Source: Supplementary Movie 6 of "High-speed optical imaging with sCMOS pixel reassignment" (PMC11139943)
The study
The authors build sHAPR, a fibre-bundle add-on that rearranges a microscope image into a thin strip so that an sCMOS camera can record it at very high frame rates. They test it on flowing cells, cardiomyocytes and neurons.

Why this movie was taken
It is an example of the electrical field stimulation used in the neuron experiments. Dissociated rat hippocampal neurons (embryonic day 18.5, 21-28 days in culture) are loaded with the calcium dye Fluo-4 AM (shown in grey, brighter when calcium rises; 488 nm excitation). A probe with platinum electrodes sits in the dish about 1 mm above the cells; pulses are given by a stimulator. A green indicator in the frame marks the time of stimulation. Single panel; it appears to be a conventional widefield view, not the small sHAPR field, but the caption does not name the camera. The printed clock runs from 0.00 to 9.87 s; from the frame count, distinct frames are roughly 0.03 s apart. Scale bar 50 µm.

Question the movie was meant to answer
Does Fluo-4 fluorescence change in the culture around the time of stimulation, and if so where and when?

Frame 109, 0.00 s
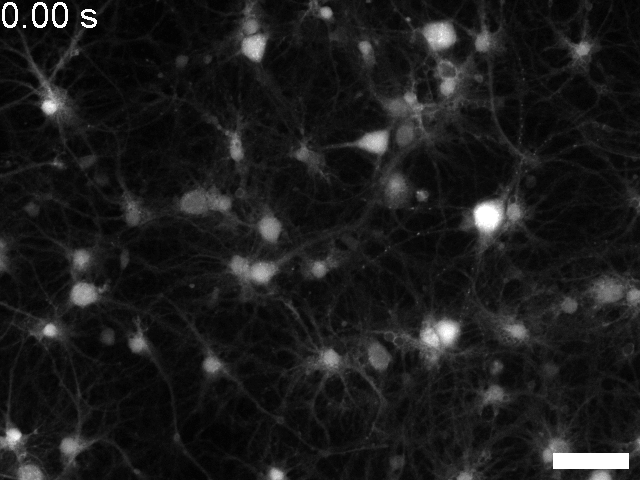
This is a mature hippocampal network, three to four weeks in culture, in which neurons have had time to grow dendrites and axons and wire into excitatory and inhibitory synapses. Here somata roughly 10-20 µm across sit in a dense mesh of processes, some tapering out of the cell body like dendrites, others thin and beaded like axons. Some star-shaped cells with many fine branches could be astrocytes, which commonly accompany such cultures, but Fluo-4 AM loads both cell types and cannot settle identity.

At rest, neurons hold cytosolic calcium near 100 nM by pumping it out. A field pulse depolarises membranes; if spikes follow, voltage-gated calcium channels open, and synaptic transmission can add NMDA-receptor entry and recruit further cells. Fluo-4 would report this as a rise within tens of milliseconds and a slower decay as calcium is buffered and extruded. The experiment asks which cells respond, and whether together.

No stimulation mark is present yet, so this frame serves as the pre-stimulus reference. Somata differ greatly in Fluo-4 signal, but the dye is not ratiometric: the brightest may simply be thicker or better loaded, or may be stressed cells with high calcium. One frame cannot show whether the network is quiet or spontaneously active.

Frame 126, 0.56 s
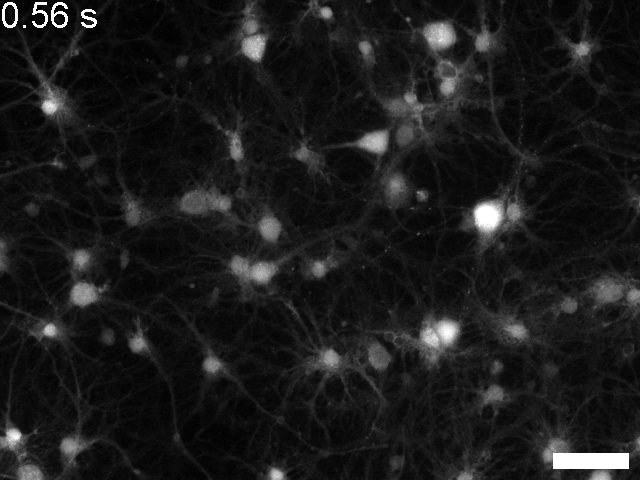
The network is not yet at steady rest in this first half second: many neurons are still clearing calcium. With no stimulation mark and no burst, Fluo-4 falls smoothly by about 2-4% in the angular somata left of centre, at the far left and near the middle, in the bright somata at the top, and faintly in the neurite mesh. Most star-shaped cells stay flat meanwhile, so bleaching or a lamp change is unlikely. A decline shared by these neurons looks like the tail of an earlier volley, evoked or spontaneous, that ended before recording began. Mature hippocampal cultures often fire synchronous bursts separated by seconds or longer, so either is possible.

The upper-left star-shaped cell is also fading, and faster: its thick branches lose almost a tenth of their signal and its soma about 4%. If it is an astrocyte, it too is coming down from a calcium rise that began earlier.

This changes the earlier question about bright somata. Several are bright partly because calcium is still raised, on top of dye load and thickness. The very brightest soma is at the display limit, but the dendrites beside it fade too, so that cell is probably recovering as well.

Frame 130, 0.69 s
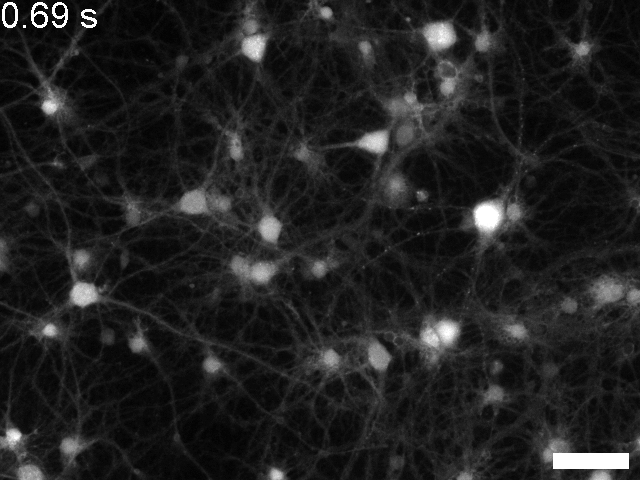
The stimulus drives much of the neuronal network into activity, and calcium climbs in at least two steps. The mark shows at 0.59 s, and Fluo-4 already rises slightly in that frame in the neurite mesh and in the angular somata left of centre and near the middle. It climbs clearly at 0.63 s, pauses at 0.66 s, then steps up again at 0.69 s, about 0.1 s after the mark. The field pulse probably triggers spikes that open voltage-gated calcium channels. Within a soma the edge leads the centre, as expected where membrane area is large relative to volume; in other cultured hippocampal neurons field stimulation also raises calcium in dendrites before the nucleus [PMC9795003].

Neurons differ in which step they favour. The lower neuron right of centre takes most of its rise by 0.63 s, whereas the far-left neuron and its long dendrites gain most at 0.69 s. A pause followed by a shared step is hard to explain by slow filling. It suggests a second spike or short burst, perhaps recruited through synapses, though an unmarked second pulse could do the same.

Many star-shaped cells change by only 1-3%, which supports their being astrocytes. Most bright somata at the top do respond, by about 15%. The very brightest is saturated, but its dendrites brighten, so it is a responding neuron too.

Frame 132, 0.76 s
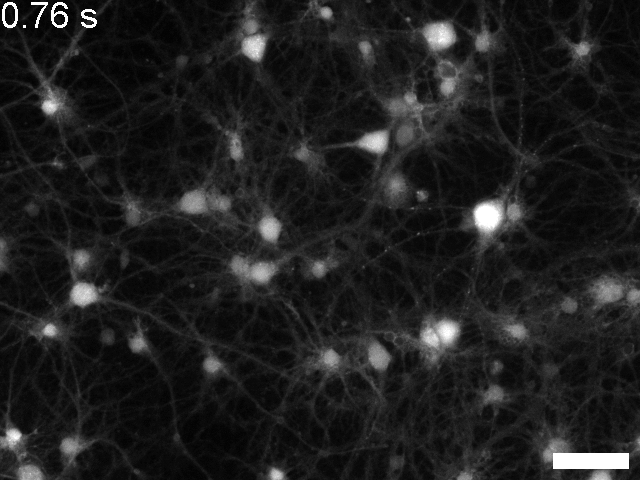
Most neurons have passed the peak of the evoked response and are starting to clear calcium. Fluo-4 in the fine neurite mesh loses about a fifth of its gain by 0.76 s, and the long dendrites that had stood out from the responding somata become fainter again, while those somata hold nearly level. The fall appears across many processes while most star-shaped cells stay nearly steady, which argues against a change in illumination.

The influx has probably dropped below removal as membranes repolarise and calcium channels close. Plasma-membrane pumps, sodium-calcium exchange and uptake into the endoplasmic reticulum could all contribute. The geometry that made thin processes rise first should also let them recover first, whereas a soma has more volume to clear per unit of membrane.

The peak comes only about 0.1 s after the mark, at the second step, so the neurons probably fired a brief burst of a few spikes rather than a prolonged reverberation, although weaker firing could continue beneath the decay.

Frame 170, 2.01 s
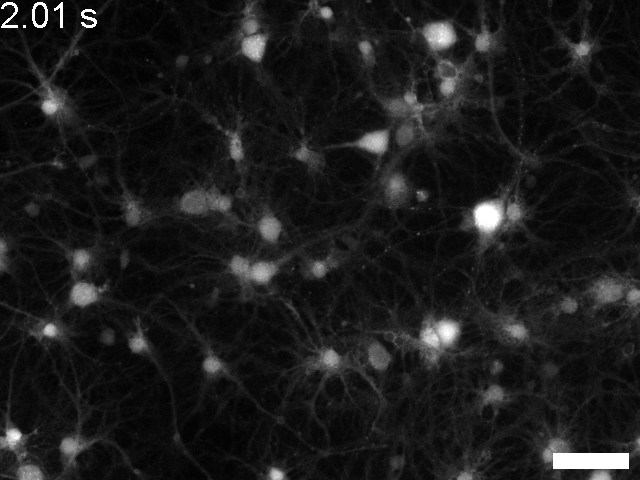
The responding neurons spend this interval clearing calcium, and no second network-wide wave appears. Two bright neurons at the top, one left and one right of centre, step up once more at 0.79 s, so they probably fire about one spike beyond the shared volley. The one right of centre then behaves differently from the rest: after two further small rises by 0.92 s it decays as a sawtooth, with sudden steps of about 2% at 1.39, 1.65 and 1.88 s. Its dendrites brighten with the steps, so these are probably its own spikes, fired without a mark and without the left-hand neurons.

Elsewhere Fluo-4 in the neurite mesh falls fastest, with about three quarters of the gain gone by 1.2 s and nearly all by 2.01 s. The smooth, angular somata dim more gradually, as expected if a larger volume must be emptied through relatively less membrane. Inside some of them a rounded outline emerges, probably the nucleus, which has to lose its calcium through the cytoplasm.

Most star-shaped cells keep their level and stand out as the mesh fades, so bleaching alone cannot explain the loss. The upper-left one keeps fading, its soma losing about a tenth, with only a small bump at the stimulus. It is probably finishing the calcium rise it entered with.

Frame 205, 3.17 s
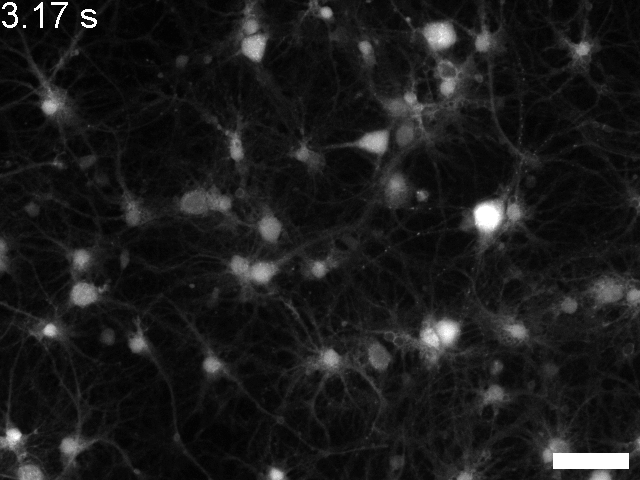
Most neurons have nearly finished recovering, but the network is not silent. Fluo-4 in the neurite mesh and in the angular somata left of centre is almost flat from 2.01 to 3.17 s, with a slight further dimming. Most of the evoked calcium there was therefore cleared within about 1.5 s of the stimulus.

The bright neuron at the top, right of centre, keeps stepping up by itself, at 2.11, 2.31, 2.61 and 2.84 s, each step followed by a decay. The very brightest neuron, whose soma is saturated, shows sudden rises in its dendrites at 2.31 s, together with its neighbour, and again at 3.07 s mainly by itself. With no mark present, these are probably spontaneous spikes or pairs of spikes. Their spread stays within the two arbors and the neurites around them, so they do not ignite the network. Inhibition, spike afterhyperpolarisation or depleted synaptic vesicles could hold the other neurons down, and Fluo-4 alone cannot separate them.

The upper-left star-shaped cell dims to its lowest level so far, its soma about a fifth below where it began. Other star-shaped cells stay level or creep up by 1-2%, with no obvious delayed response by about 2.6 s after the stimulus.

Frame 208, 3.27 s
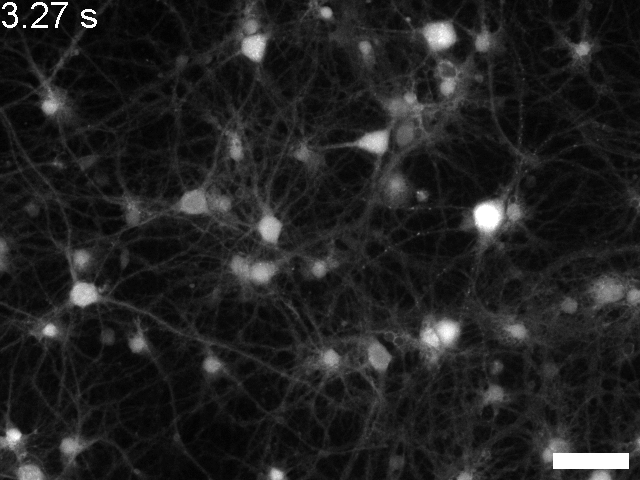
A second stimulus, marked at 3.20 s, drives the neurons again, 2.6 s after the first. Fluo-4 rises strongly across the neurite mesh in the marked frame, nearly pauses at 3.23 s and steps up again at 3.27 s, so calcium entry begins within about one frame of the pulse and comes in discrete bouts. Any afterhyperpolarisation or vesicle depletion left by the first volley did not prevent a new response.

The neurons share both steps but weigh them differently. The angular neuron near the middle shows its dendrite fan at 3.20 s, whereas its larger neighbour to the left, with the rounded nuclear outline, takes its bigger step at 3.27 s. Such differences could reflect extra spikes in some cells, perhaps recruited through synapses, so direct depolarisation need not explain every cell. In that neighbour the outline fades as the soma's angular edge fills in: the edge is at about three quarters of its eventual rise in this frame and the centre at little more than half, which supports the nuclear reading.

The star-shaped cells stay nearly level, again consistent with astrocytes.

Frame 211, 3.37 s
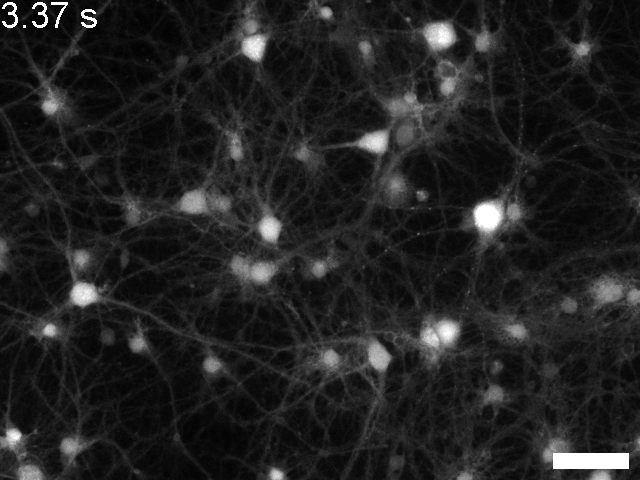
The neurons undergo a third calcium step about 0.13 s after the pulse. Fluo-4 barely changes from 3.27 to 3.30 s, then jumps at 3.33 s in nearly all the angular somata and their long dendrites. With the steps at 3.20 and 3.27 s, this makes a staircase with treads of about 0.07 s. The lower neuron right of centre changes most: its soma gains nearly half its whole response in this one frame, and dendrites that were faint now extend far to its left and below. By 3.37 s these dendrites have partly faded while the somata stay raised, repeating the faster clearance from thin processes.

Pauses followed by steps shared by several cells are hard to explain by slow filling. They suggest a short burst of spikes at roughly 15 per second, probably sustained through recurrent synapses, although unmarked later pulses in a train could look alike. In other cultured networks, brief wide-field stimuli evoke an early direct response followed by a later one that depends on recurrent connections [PMC4838830].

The star-shaped cells show at most a few percent change, so illumination is an unlikely cause.

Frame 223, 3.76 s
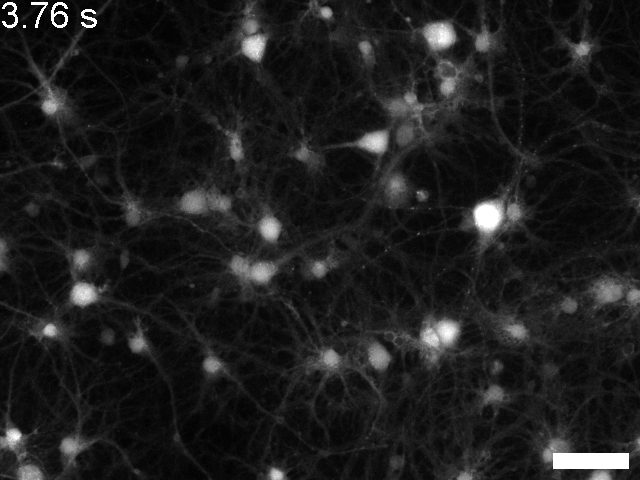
The shared burst dies out and the neurons clear calcium again. Fluo-4 falls steadily from 3.37 s with no further common step. The long dendrites of most responding neurons lose more than half of their added signal by about 3.56 s, the far-left neuron's somewhat more slowly, then fade into the mesh, while the somata decline gradually. Any recurrent firing behind the staircase was therefore brief. Inhibition, afterhyperpolarisation or vesicle depletion could have stopped it, and the end of an unmarked pulse train would look similar. Only the bright neuron at the top, right of centre, steps up once more, alone, at 3.73 s, as it did between the first two pulses.

The lower neuron right of centre now shows the reverse of its rise: its angular edge and dendrite bases dim first, falling by half in under 0.2 s against about 0.5 s for the centre, leaving a rounder core. The same happens in the large soma left of centre. This fits cytoplasm emptying ahead of the nucleus, although the thicker cell centre would also stay brighter.

Most star-shaped cells hold level. In the upper-left one the thick branches, which rose with the pulse, keep climbing slowly while the neurites around them fade, so this is probably the cell's own calcium.

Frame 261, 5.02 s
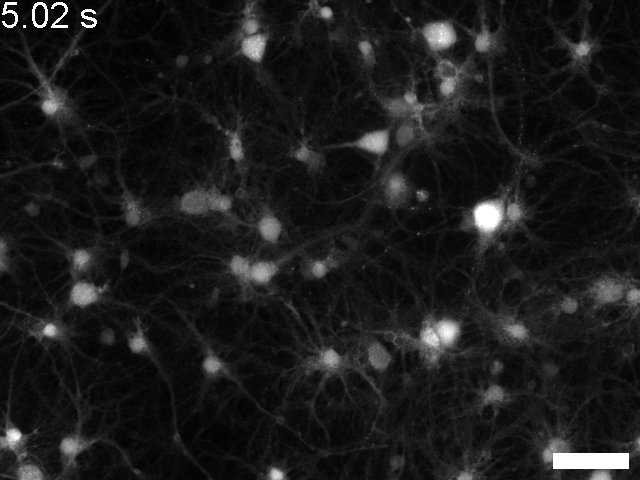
The neurons keep returning toward rest after the second volley, with no stimulus mark and no network-wide rise. Fluo-4 in the mesh and remaining dendrites is about 90% recovered by 4.4 s, then nearly levels off. The responding somata decline over a longer tail. Pumps, exchange and reuptake probably clear the rest. The two right-hand bright neurons still fire on their own: their dendrites step up together at 4.42 s, and the upper one again at 4.72 s.

The last loss is in the cell centres. In the lower neuron right of centre and the angular soma near the middle, the bright core now dims toward the level of its surroundings. That fits a nucleus emptying through the cytoplasm; in other hippocampal neurons the nuclear envelope itself adds no measurable delay [PMC1950097], so distance and volume probably set the lag.

Somata recover more slowly than after the first pulse, matching their larger response: at 5.02 s the far-left neuron still holds about 15% of its gain. The branches of the upper-left star-shaped cell peak near 4.1 s, about 0.9 s after the mark, then fade, while its soma stays flat. A slow branch rise of this kind fits a delayed astrocyte response, though one event could be coincidence.

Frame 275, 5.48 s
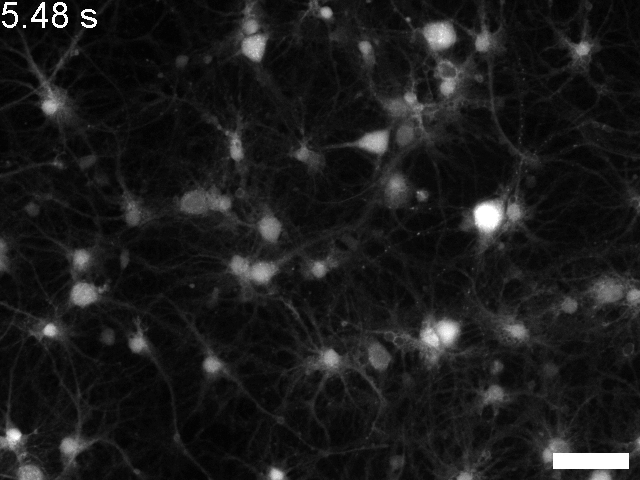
The network comes close to rest through this half second, with no stimulus mark and no shared rise. Fluo-4 in the neurite mesh is flat, while the slower somata, such as the far-left neuron and the bright ones at the top, still lose the last tenth or so of their response. Calcium entry and removal are therefore nearly back in balance about 2.3 s after the second pulse. Even the bright neuron at the top, right of centre, shows no step here, so its own firing has paused.

The quiet also bears on the stepped response. Whatever produced the later steps, recurrent firing or unmarked pulses, has not left the network in a state that bursts by itself. So far, network-wide rises have come only at or just after a marked stimulus, which strengthens the link between pulse and response, although two trials are few and single neurons do fire unprompted.

Most star-shaped cells show no late rise. The branches of the upper-left one continue to fade from their slow rise.

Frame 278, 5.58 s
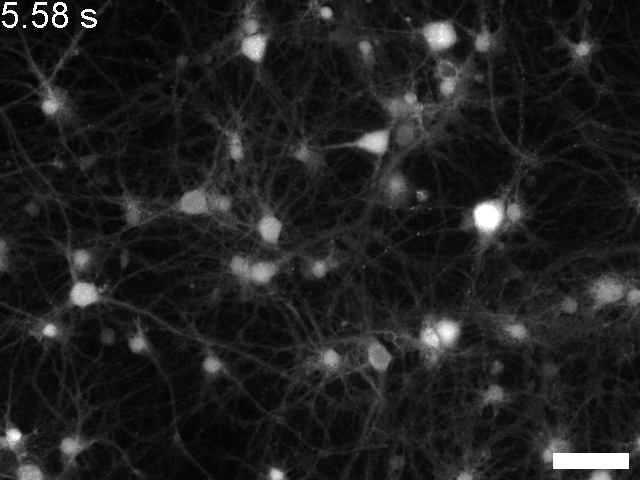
A third stimulus, marked at 5.51 s, drives the neurons once more. Fluo-4 already rises across the neurite mesh in the marked frame, by about a third of what it will reach here and more in some cells, and then climbs by similar amounts at 5.54 and 5.58 s, without the clear pause seen after the second pulse. Calcium entry therefore follows this pulse too, weakening the chance that the earlier pairings were coincidental spontaneous bursts. A continuous climb suggests that neurons now fire at more scattered times, or that their spikes straddle the frames.

The same angular neurons respond: the soma near the middle shows its fan of dendrites, the far-left one its long process, and the large soma left of centre fills its edge from the marked frame on, hiding its nuclear outline. The lower neuron right of centre is the exception. Its soma does not change in the marked frame and gains mostly at 5.58 s, although its neighbours have already fired. A field that depolarised all cells equally would not do this, so synaptic recruitment or a higher threshold is likely for that cell.

The star-shaped cells change by only a few percent.

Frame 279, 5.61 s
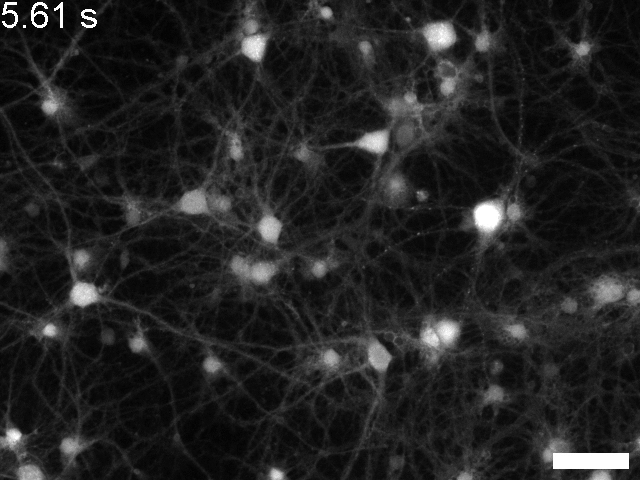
The calcium rise continues into its last and, in some neurons, largest step. Fluo-4 climbs again at 5.61 s, about 0.10 s after the mark, by about as much across the mesh as in each of the preceding frames, so this response is a steady climb rather than a pause and a jump. The same angular neurons take part: the soma near the middle and its dendrite fan, the large soma left of centre, the far-left neuron, and most strongly the lower neuron right of centre, whose soma edge fills in as long dendrites light up to its left and below.

That lower neuron, silent in the marked frame, gains more here than in any earlier frame of this response. It was also strongest late after the second pulse, but after the first it rose early, so it is not a fixed follower; the balance of synaptic input and direct drive probably shifts between trials. Dendrites brightening along with somata fits new spikes opening calcium channels, perhaps with NMDA-receptor entry. Uneven timing between cells and trials is easier to reconcile with recurrent firing than with a fixed, unmarked pulse train that drives every cell.

The star-shaped cells again change little, which argues against a change in illumination.

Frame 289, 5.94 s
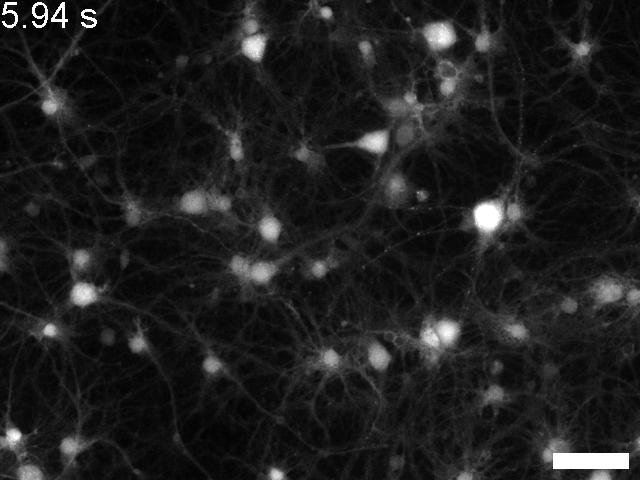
The neurons stop firing together and begin clearing calcium, as they did after the earlier pulses. Fluo-4 in the dendrites falls from about 5.64 s with no further step, while the centres of the large soma left of centre and the lower neuron creep up for a frame or two more. The dendrite fan of the angular neuron near the middle loses about half of its added signal by 5.78 s and most by 5.94 s; the far-left neuron's long process is slower and still keeps almost half. Calcium entry has probably dropped below removal, with thin dendrites again recovering ahead of their somata.

The large soma left of centre and the lower neuron also lose their angular edges while their rounded centres stay bright. The edge led and the centre lagged after the first two pulses as well, so this is probably a regular feature of these cells.

The shared rise stops 0.10-0.13 s after the mark each time, although its internal steps differ. Synaptic inhibition or vesicle depletion could end it at a similar point, but so could a fixed, unmarked pulse train. Most star-shaped cells hold level, their branches emerging as the overlying neuronal signal fades.

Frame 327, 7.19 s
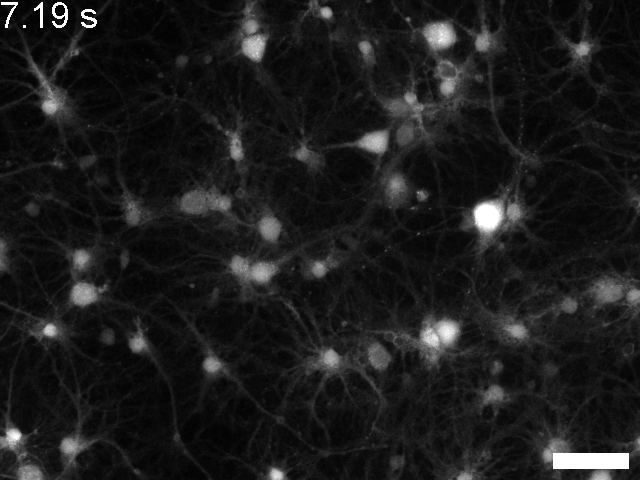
The neurons finish clearing the third volley, with no stimulus mark and no network-wide rise. Fluo-4 in the mesh drops mostly by about 6.6 s, then nearly levels off, and the rounded centres of the responding somata dim more slowly toward their surroundings, again fitting nuclei emptying last. The bright neuron at the top, right of centre, resumes its own firing, with steps at about 6.2-6.3 and 6.77 s.

The upper-left star-shaped cell now produces its clearest response. Its thick branches brighten gradually from roughly 6.4 s, gaining about a quarter by 7.1 s, while its soma stays flat until about 7 s and has only begun to rise at 7.19 s. A branch of another star-shaped cell, lower right of centre, brightens over nearly the same time, from about 6.6 s. Slow, branch-first rises resemble astrocyte calcium signals, which in other preparations often depend on store release through IP3 receptors.

Two separate cells rising about a second after the third pulse fits transmitter from the evoked neurons acting on them. After the second pulse the upper-left branches also peaked late, but after the first they only kept falling, so spontaneous activity remains possible. Other star-shaped cells stay nearly level.

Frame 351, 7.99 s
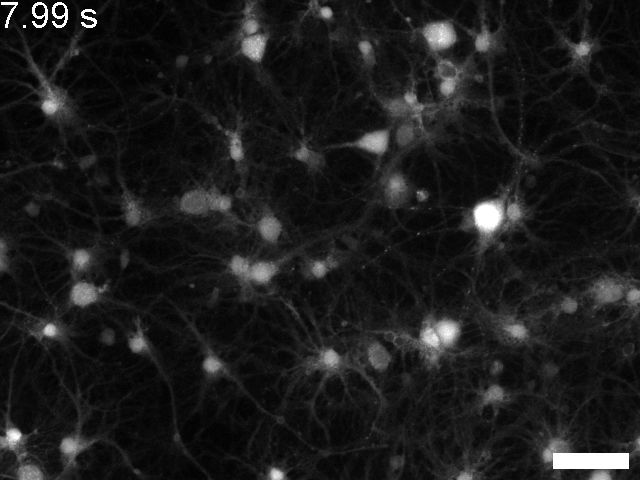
Most neurons rest through this interval, about 1.7 to 2.5 s after the third pulse. Fluo-4 in the mesh and the responding somata is nearly flat, with at most a slight further loss, so entry and removal are close to balance. The bright neuron at the top, right of centre, still steps up unprompted at 7.46 s and, with some of the neurites around it, at 7.95 s, without igniting the others.

In the upper-left star-shaped cell the calcium signal now shifts from the branches to the soma. Fluo-4 in the thick branches fades by about a sixth, while the soma, which had barely moved during the branch rise, brightens by about 5%. The order, branches first and cell body later, is what astrocytes in the mouse hippocampus show when activity travels from processes to soma over seconds [PMC11089000]. Here it could be calcium or IP3 moving inward, or a separate somatic release. It is far slower than the neuronal onset.

The branch of the second star-shaped cell, lower right of centre, also fades again. Most others show no matching change. Whether these rises answer the neurons or arise spontaneously is still open, because the delay and size differ from pulse to pulse.

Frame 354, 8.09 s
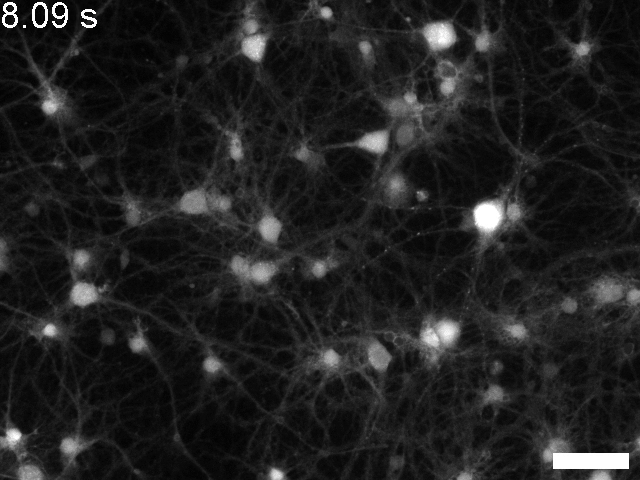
The neurons answer a fourth stimulus, marked at 8.02 s, about 2.5 s after the third, so each marked pulse so far has brought a shared calcium rise. The onset is nearly simultaneous. In the marked frame Fluo-4 already rises across the whole mesh, shows the dendrite fan of the angular neuron near the middle and fills the edge of the large soma left of centre. It then holds or eases slightly at 8.05 s. So abrupt a rise fits many neurons being driven to spike directly by the field, with the pulse falling early in the frame.

A small second step follows at 8.09 s in only some cells: the lower neuron right of centre gains about as much again as at first, and the large soma left of centre a little, while much of the mesh hardly changes. This stagger probably reflects a few neurons firing again, perhaps through synapses. The lower neuron answers early this time as well as after the first two pulses, so its silence in the third marked frame was not its rule.

The star-shaped somata stay nearly level. At 0.07 s after the mark, the later step that ended the previous responses at 0.10-0.13 s has not yet had time to appear.

